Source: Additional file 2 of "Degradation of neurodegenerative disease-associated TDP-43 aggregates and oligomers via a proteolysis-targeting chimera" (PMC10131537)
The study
The authors make PROTACs, small molecules meant to link the C-terminal fragment of TDP-43 (C-TDP-43), a protein that aggregates in ALS, to the cell's degradation machinery. They test them in Neuro-2a cells and in transgenic C. elegans.

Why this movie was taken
It belongs to the worm motility assay and shows the YFP control strain (IW62, Psnb-1::YFP), which makes YFP alone in all neurons. Companion movies show worms making YFP-C-TDP-43, without and with PROTAC 2. One-day adults are filmed in 1x PBS buffer under a stereomicroscope with a CCD camera; body bends are counted over 30 s, one bend being the head crossing the mid-body. It is a single transmitted-light-type view, with worms dark on grey; no fluorescence is apparent. No drug treatment is stated for this file. The printed clock runs 00:00 to 00:30, taken as min:s to match the 30 s assay; 162 frames, about 0.19 s apart if evenly spaced. Scale bar 1 mm.

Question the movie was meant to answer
How do worms making YFP alone move in liquid, and how often do they bend in 30 s?

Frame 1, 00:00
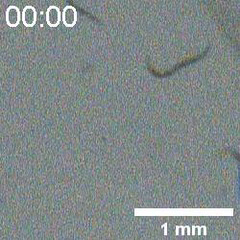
The worm in full view is held in a shallow bend, with one end hooked and the rest of the body fairly straight, a posture that fits one phase of swimming, though a single frame cannot show that it is moving. Parts of other worms lie at the edges of the field. Its visible length along the midline is about 0.8 mm, probably a slight underestimate for a one-day adult because the thin ends fade into the noise. The finer end may be the tail, but I cannot yet assign head and tail.

In C. elegans, cholinergic motor neurons contract body-wall muscle on one side while driving GABA neurons that relax the opposite side. Alternating dorsal and ventral contraction, coordinated along the body by proprioceptive feedback, makes the bends. In liquid, healthy young adults typically thrash at about 1.5–2 cycles per second, faster than they crawl.

The Psnb-1 promoter makes YFP throughout this nervous system, but the reporter is not seen here; contrast comes from the body itself. Bend rate therefore serves as a whole-animal readout of neuromuscular output. This strain sets the baseline for YFP without the aggregating C-TDP-43 fragment, against which the companion worms can be judged.

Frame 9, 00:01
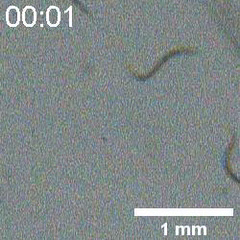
The worm is swimming: its motor circuit is switching contraction from one side of the body wall to the other. The hooked end deepens its bend, swings across to the opposite side and back, and does so again, completing slightly more than two cycles in about 1.5 s, near 1.5 per second. That is within the usual range for young adults, though each cycle is sampled only three or four times. Nearby worms also flex back and forth, so the movement is active rather than drift.

The whole worm advances by about 0.15 mm with this swinging end in front, while the finer end trails. The leading end is therefore probably the head and the finer end the tail, as suspected earlier. Forward thrust probably comes from bends passing tailward, likely driven by B-type cholinergic motor neurons, which support forward movement in *C. elegans*.

The body now forms a gentle S, with muscle on opposite sides probably shortened in front and rear halves. That fits the phase lag of a travelling wave.

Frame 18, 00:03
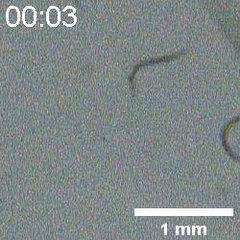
The motor circuit keeps reversing the side of contraction at a steady rhythm and drives the worm slowly forward. The now sharply bent end crosses from side to side about five times in 1.7 s, some two and a half cycles, near 1.5 per second, often swinging across within a single frame step (about 0.2 s). The opposite end also alternates. The body moves about 0.14 mm with the swinging end in front, the same slow pace as before, which again favours that end as the head.

The S has given way to one strong bend with the rest of the body nearly straight. Muscle on the inner side of that bend is probably shortened while the opposite side is relaxed through GABA input. In liquid, where drag is low, *C. elegans* typically uses longer, C-like bends than in crawling. The partly visible neighbour opens its C, curves differently, then re-forms it, so its motor output also alternates.

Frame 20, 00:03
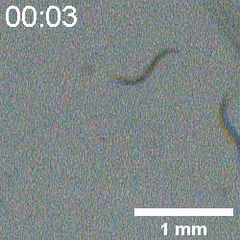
The worm passes a bend from its leading end toward its finer end, which gives the most direct support yet for calling the leading end the head. The bend behind the head in the previous frame lies in the rear half one step later and close to the tail now, having moved about 0.45 mm in roughly 0.4 s. Meanwhile a bend of opposite curvature forms at the head and begins to follow it, making the S.

Muscle behind the head has therefore probably switched sides while contraction on the first side persists farther back. In *C. elegans*, B-type motor neurons are thought to sense local bending and pass the signal along the body (PMC6010301), a feedback that can carry a bend tailward. Although swimming favours C shapes, this animal passes through a clear S. It advances less than 0.1 mm.

The neighbour's visible part flips curvature and back, close to one cycle in this interval, compatible with vigorous thrashing. Sampling is too sparse for a precise rate.

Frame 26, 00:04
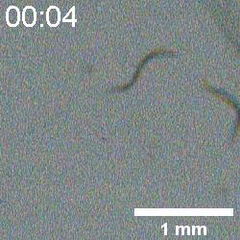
The motor circuit completes about two full cycles in roughly 1.15 s, so the animal is probably thrashing near 1.7 cycles per second, within the usual range for healthy young adults. The head bends to one side, then the other, and repeats this, though a 0.2 s step samples each cycle only about three times.

In the second cycle a strong bend forms behind the head, and over about 0.4 s it moves roughly 0.25 mm tailward while the head curls the opposite way, leaving the worm in an S of opposite curvature to the one before. This repeats the head-to-tail wave seen earlier and strengthens the head assignment. B-type neurons probably relay the bend, with GABA neurons relaxing the opposing muscle. Net travel is under 0.1 mm, so the vigorous muscle work yields little progress.

The neighbour also reverses its curve repeatedly. Its free end changes sides before the adjoining body, so that end is possibly its head.

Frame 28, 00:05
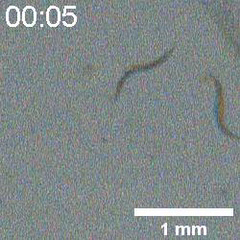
The motor circuit advances by about half a cycle, turning the worm's S into nearly its mirror image in about 0.4 s. The bend behind the head travels roughly 0.4 mm toward the tail, while the earlier tail-side bend moves off the tail. At the head, an opposite bend starts at the tip one step later and has reached the front third by the end. This order repeats the head-to-tail wave and again supports the head assignment. Muscle on the two sides has probably exchanged contraction and GABA-assisted relaxation at each level, with a delay along the body.

Half a cycle in this time gives about 1.3 cycles per second, but one step of timing error makes it compatible with the earlier 1.7. The worm still barely advances.

In the neighbour, a bend near the free end moves down the body while an opposite hook forms at the tip, strengthening the guess that this end is its head.

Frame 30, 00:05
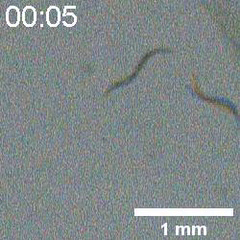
The motor circuit runs another half cycle in about 0.4 s, flipping the worm's S once more. The bend that sat behind the head travels about 0.4 mm to near the finer end. An opposite bend appears behind the head one step later, then follows it tailward by about 0.15 mm. With the previous interval this makes roughly one full cycle in 0.75 s, near 1.3 cycles per second, though one step of error still allows 1.7. The wave again runs from the presumed head to the tail, so sequential excitation by B-type neurons remains the likely drive. The worm advances less than 0.1 mm.

The neighbour deepens its head-end hook into a broad C, the long-bend shape typical of swimming, with most of its body briefly in view. Its free end then whips across within one step, while the original bend persists farther back. Muscle near that end has probably switched sides first, further supporting it as the head.

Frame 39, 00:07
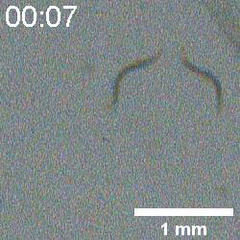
Both worms swim forward, but the neighbour gains about twice as much ground, so in this strain similar bending can give different progress. The neighbour's free end leads by roughly 0.2 mm, bringing the whole body into view. This makes that end very probably the head. Its motor circuit passes through a broad C between two similar S postures about half a second apart, which suggests a rate at least as fast as the first worm's.

The first worm completes about two and a half cycles in roughly 1.7 s, near 1.5 per second, and advances about 0.1 mm, so it creeps forward rather than thrashing on the spot. A bend behind its head travels about 0.4 mm tailward in 0.4 s before a new one forms on the same side, so B-type neurons are probably still relaying contraction in order. The difference in progress probably reflects wave shape, as the neighbour bends in longer, deeper curves, or differing drag near the dish floor. Body-bend counts report motor rhythm, not propulsion.

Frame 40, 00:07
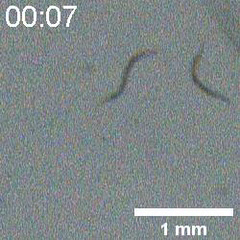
Both motor circuits carry their bends about a quarter of a cycle along the body within this clock second. In the first worm, the main bend shifts by roughly 0.2 mm toward the end nearer the neighbour while an opposite bend grows at the far end, restoring an S. That order makes the far end the likely head, where muscle has probably begun contracting on the other side while the older contraction persists behind it.

The neighbour turns its S into a single broad bend. The bend behind its leading end moves about 0.15 mm to mid-body, and the opposite bend at the other end largely disappears. This direction supports the leading end as the head, although that end also tapers finely here, so a reversal driven by A-type motor neurons is not fully excluded.

Neither worm clearly advances. The change is compatible with the earlier rates, but too brief to refine them.

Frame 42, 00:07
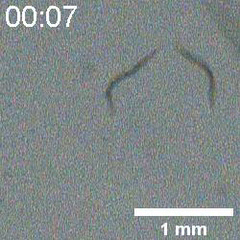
Both motor circuits advance by about half a cycle in roughly 0.4 s, near 1.3 cycles per second, with 1.7 still possible given one step of timing error. In the first worm, the bend beside the presumed head moves about 0.3 mm toward the other end and weakens. The older tail-side bend runs off that end, while the head first turns the opposite way and then bends sharply. Head muscle has therefore probably swapped its contracting side first.

The neighbour shows the switch clearly: its mid-body bend moves tailward and straightens out as a small opposite hook forms at the leading end, and one step later that curvature occupies the mid-body. The leading end sweeps about 0.25 mm sideways, the type of swing the assay counts. Proprioceptive relay through B-type neurons remains the probable drive. The repeated wave direction favours these head assignments, although wave direction alone cannot exclude backward swimming. Neither worm clearly advances.

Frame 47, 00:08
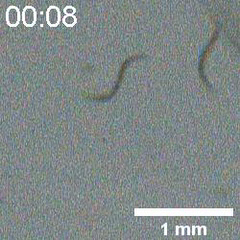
Both motor circuits run about one and a half cycles, and both worms return to nearly the same posture after about 0.56 s. Taken alone that is close to 1.8 cycles per second, but one step of timing error makes it compatible with the steady rhythm near 1.5 seen so far.

In the first worm, the bend behind the presumed head moves roughly 0.35 mm tailward in 0.4 s before a new one forms there on the same side, and the animal advances about 0.1 mm. The neighbour passes bends rearward from the end that began beside the first worm's tail, and swims nearly 0.2 mm with that end in front. Wave direction and travel now agree, so that end is very probably the head, and forward swimming driven by B-type neurons is likelier than reversal.

The rhythms match, but the wave shapes do not: the neighbour's wave is about one and a half body lengths long, the first worm's only about 0.8. Other work finds a wavelength longer than the body in low-viscosity fluid (PMC4277086), so the neighbour shows the more typical swimming form, and its longer, deeper bends may explain its greater thrust.

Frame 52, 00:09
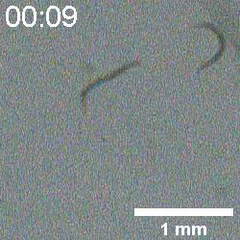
The first worm keeps its swimming rhythm while the neighbour begins a turn. The neighbour's leading end, which is now the end farther from the first worm, hooks one way and then swings hard to the other, and the body closes into a broad C with the head brought round toward its own flank. Muscle along most of the inner side is probably shortened together, and the head has been carried away from the line along which the worm was swimming. Bends still pass rearward from this end, so it remains very probably the head. During this change the neighbour gains only about 0.1 mm, no more than the first worm, so its usual advantage in thrust is briefly lost.

Similar postures return in the first worm after about 0.75 s, compatible with the same rhythm near 1.5 cycles per second once frame spacing is allowed for. A bend lingers behind the presumed head for about one step, then travels roughly 0.35 mm tailward in 0.4 s. The opposite bend forms behind it, and by the end the head has switched back while the rear half straightens. B-type neurons probably still pass contraction rearward.

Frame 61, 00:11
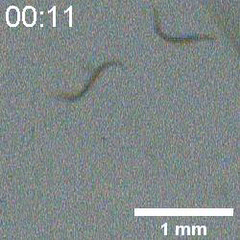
Both motor circuits sustain forward swimming, and the neighbour completes its turn. Its head swings out of the C to the side and the body follows, so that it now swims along a line rotated by roughly 70°, with the same end leading; this end now lies nearer the first worm's side of the field. Once turned, it passes bends tailward and regains speed, covering about 0.35 mm in 1.7 s. Its wave can move quickly, carrying one bend about 0.25 mm in a step. Deep one-sided bending has thus served as steering, with the rhythm resuming straight after it.

The first worm advances a little under 0.2 mm with its presumed head in front, slightly faster than its earlier pace. Travel therefore agrees with wave direction in this worm too, making that end very probably the head. Its head-side hook returns twice in roughly 1.3 s, near 1.5 cycles per second. Within one step a mid-body bend shifts tailward while an opposite bend forms behind the head, restoring the S, as expected if contraction is relayed by B-type neurons.

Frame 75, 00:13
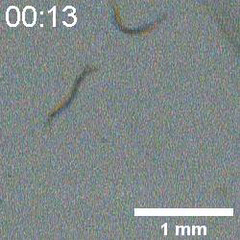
Both motor circuits keep up forward swimming at a steady rhythm. The first worm advances about 0.2 mm in 2.6 s with its assigned head leading, the same slow pace it has held since the start. Its head-side bend shifts about 0.35 mm tailward in roughly 0.4 s while the front end turns the other way, and this sequence repeats about every two-thirds of a second, as expected if B-type neurons relay contraction.

The neighbour advances about 0.45 mm, twice as far, on its new heading. It shows the same broad C at the start, middle and end, roughly 1.3 s apart, with one more such C between each pair, so there are two cycles per repeat, near 1.5 per second. Held for 30 s, that would be about 45 full cycles. Its longer bends, spanning most of the body, probably give more thrust per stroke than the first worm's tighter S at the same rhythm.

The neighbour's leading end is the same end that led before its turn, so the head assignment carries through.

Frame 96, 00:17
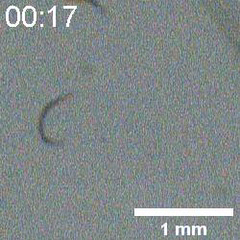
The motor circuit of the fully visible worm keeps up its swimming rhythm, near 1.5 cycles per second, while the animal moves about 0.3 mm away from the other worm at its usual slow pace. Bends pass from the leading end rearward in stroke after stroke, so this is forward swimming with the head in front, probably relayed by B-type neurons. The head bends more strongly to one side than the other, and the heading swings gradually that way, a possible form of steering.

In the last half second or so the rhythm breaks. The head bends to the favoured side and does not cross back: the S becomes a broad C, and the leading end swings about 0.3 mm inward over successive frames as the curve spreads down the body. Muscle along most of the inner side is probably shortened together, with GABA neurons relaxing the outer side. A C is the long bend typical of swimming in *C. elegans*, but this one is held longer than a normal half-cycle and may be the start of a turn. The other worm changes its curve while moving partly out of view.

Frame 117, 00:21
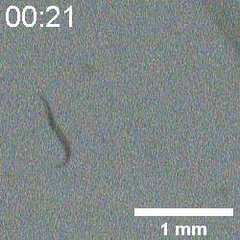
The worm makes a deep turn and its swimming then falters. The C closes further until head and tail lie only about 0.2 mm apart in a near ring, so one side has stayed contracted for close to a second. The body then opens in an S, and bending resumes more slowly, near 1.2–1.3 cycles per second, with repeated deep strokes toward the same side. In other work, coils of this kind are described as a pulse of head curvature added to the ordinary body wave (PMC5030097).

Around 00:20 the head hooks hard to that side while the rest stays nearly straight, and the bend passes back only as far as mid-body. The head meanwhile crosses about 0.25 mm to the opposite hook roughly half a second later. Muscle behind it has therefore probably switched sides, with GABA neurons relaxing the side that had been shortened. This is the last bend clearly carried tailward: by 00:21 the rear half is almost straight.

Net travel is only about 0.15 mm in 4 s, half the earlier pace. The loss of progress coincides with the slower, shallower wave, so the drive to the rear body has probably weakened. The leading end remains the head.

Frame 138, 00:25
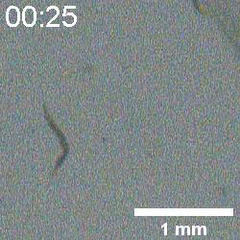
The worm's full swimming stroke gives way to small, one-sided flexing at the head, and it hardly travels, shifting less than 0.1 mm in about 4 s. The head end curls to the same side again and again, about every 0.7 s, and relaxes to nearly straight between curls, with at most a slight tip the other way. No mirror-image bend follows. The curve stays within the front 40% of the body, and the rear half remains almost straight.

The rhythm of about 1.4 per second is close to the earlier swimming rate, so the head circuit probably keeps oscillating while bends are no longer passed on to the rear body. A drop in B-type or premotor drive could do this, but no neuron is reported here. In liquid, *C. elegans* alternates swimming with quiet bouts that last minutes (PMC2834598). This brief, incomplete lull is not the same thing, though it may reflect a similar loss of drive. The head end looks blunt and short around 00:23–00:24, so part of its stroke may be out of the plane of view and the real amplitude larger.

Part of another worm appears at the field edge at the end; whether it is the earlier neighbour is unknown.

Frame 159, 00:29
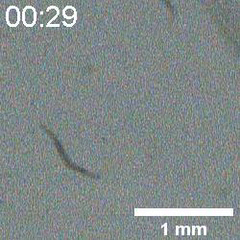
The worm makes a deep turn. The one-sided head flexing continues at first, including a broad C, until about 00:26. The head then crosses to the opposite side and curls steadily, from an S to a hook to a deep U, without swinging back in between. The bend lasts about 1.5 s, several times a normal half-cycle, and brings the head round to within 0.2 mm of the rear body. Its centre stays about a third of the way back from the head, while an older opposite bend slides slowly off toward the tail.

One side of the front body wall is therefore probably contracted for a prolonged time, with the other relaxed through GABA input. In *C. elegans*, the SMD and RIV motor neurons are implicated in the amplitude and ventral bias of such deep turns (PMC5030097), though neither is reported here, nor whether this bend is ventral.

The U then opens within about two steps into a shallow S, and the body axis ends up rotated by about 40°. The turn thus reorients the animal and ends the lull: the worm lengthens out along a new line. The worm at the field edge also changes position and curve. No lasting paralysis is evident.

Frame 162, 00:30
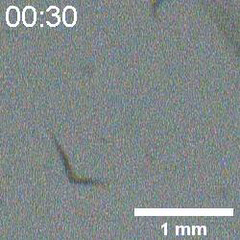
The worm is still active as the 30 s assay ends, but in slow, one-sided strokes rather than its earlier alternating swim. The shallow S deepens within one step into a J as the head swings up, toward the same side as the deep U before it, and the bend then sharpens. By the last frame the head flattens while the sharp bend remains, so muscle near the tip is probably relaxing before muscle behind it.

The bend stays on one side for at least 0.4 s, slightly longer than a half-cycle at 1.5 per second, and stays about 40% of the way back instead of travelling. This supports continued one-sided contraction, as in a turn. The stroke pulls the tail forward by more than 0.1 mm along the new heading, so the animal is moving again, head first.

The worm at the field edge also changes curve. YFP alone is thus compatible with vigorous swimming, near 1.5 cycles per second, but this worm did not sustain it. That rate held for about 18 s, then slowed, gave way to small one-sided head flexing and ended in a turn, so a full-assay extrapolation to 45 cycles would overstate its bends.

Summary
The motor circuit drives body-wall muscle alternately on the two sides, bending the worm in liquid. In *C. elegans*, cholinergic motor neurons excite one side while GABA neurons relax the other, and proprioceptive B-type neurons can relay bends tailward. From 00:00 to about 00:17 the first worm swims steadily forward at about 1.55 cycles per second. Its bends pass from head to tail (S at 00:05, strong single bend at 00:07) and carry it at about 0.08 mm/s. A neighbour keeps the same rhythm but travels about twice as fast, and at 00:09–00:10 it closes into a C and turns by roughly 70°. Near 00:18 the first worm curls into a near ring, then bends more slowly (about 1.2–1.3 cycles per second). From about 00:21 to 00:26 it only flexes its head to one side, with the rear body nearly straight and almost no travel. From about 00:27 to 00:28 it holds a deep U for about 1.5 s, reorients by about 40°, and is bending again at 00:30. It moves about 1.4 mm in the first 18 s and little after that. No lasting paralysis appears.

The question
The movie answers this for one worm. A worm making YFP alone swims vigorously with tailward waves, at about 1.55 cycles per second for the first 18 s, and a neighbour matches that rate. That is about 55 bends if each side counts. About seven more follow by 00:21, and only a few clear head crossings after that. The total is roughly 65 side-to-side bends in 30 s, or about 80 if the shallow one-sided head swings are scored too. Extrapolating the early rate would give over 90, so how the late flexing is scored matters. About three or four samples per cycle limit the count by a few bends. The single worms in the companion movies bend more slowly: about 0.7 cycles per second with YFP-C-TDP-43 and about 1.0, between deep turns, with PROTAC 2. One worm per file cannot give strain means.

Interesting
Rhythm and thrust come apart. The two worms share a rhythm, yet the neighbour travels twice as fast. Its wave is about one and a half body lengths long, the first worm's about 0.8–1. In other work, swimming waves in low-viscosity fluid are longer than the body (PMC4277086), so the first worm's shorter wave may explain its weak thrust. The difference is clear; its cause (individual, size or drag near the dish floor) is a guess. Midline tracking of many IW62 and N2 worms, with particles to report flow, would test it.

The late change is a real change in behaviour rather than missed strokes. The head keeps a rhythm near 1.4 per second on one side while bends stop passing to the rear body. This might be reduced drive to the body motor neurons, or a roll that hides part of the stroke from view. Filming from two angles, or calcium imaging of head and B-type neurons, would separate these.

The deep bends at 00:18 and 00:27–00:28 are turns, and the second follows the lull and ends in a new heading. SMD and RIV neurons are implicated in such turns (PMC5030097), but nothing here reports them. Both companion worms also hold deep bends for about 2 s, so these bends are not special to this strain, and a count over a fixed 30 s will fall whenever a worm turns.

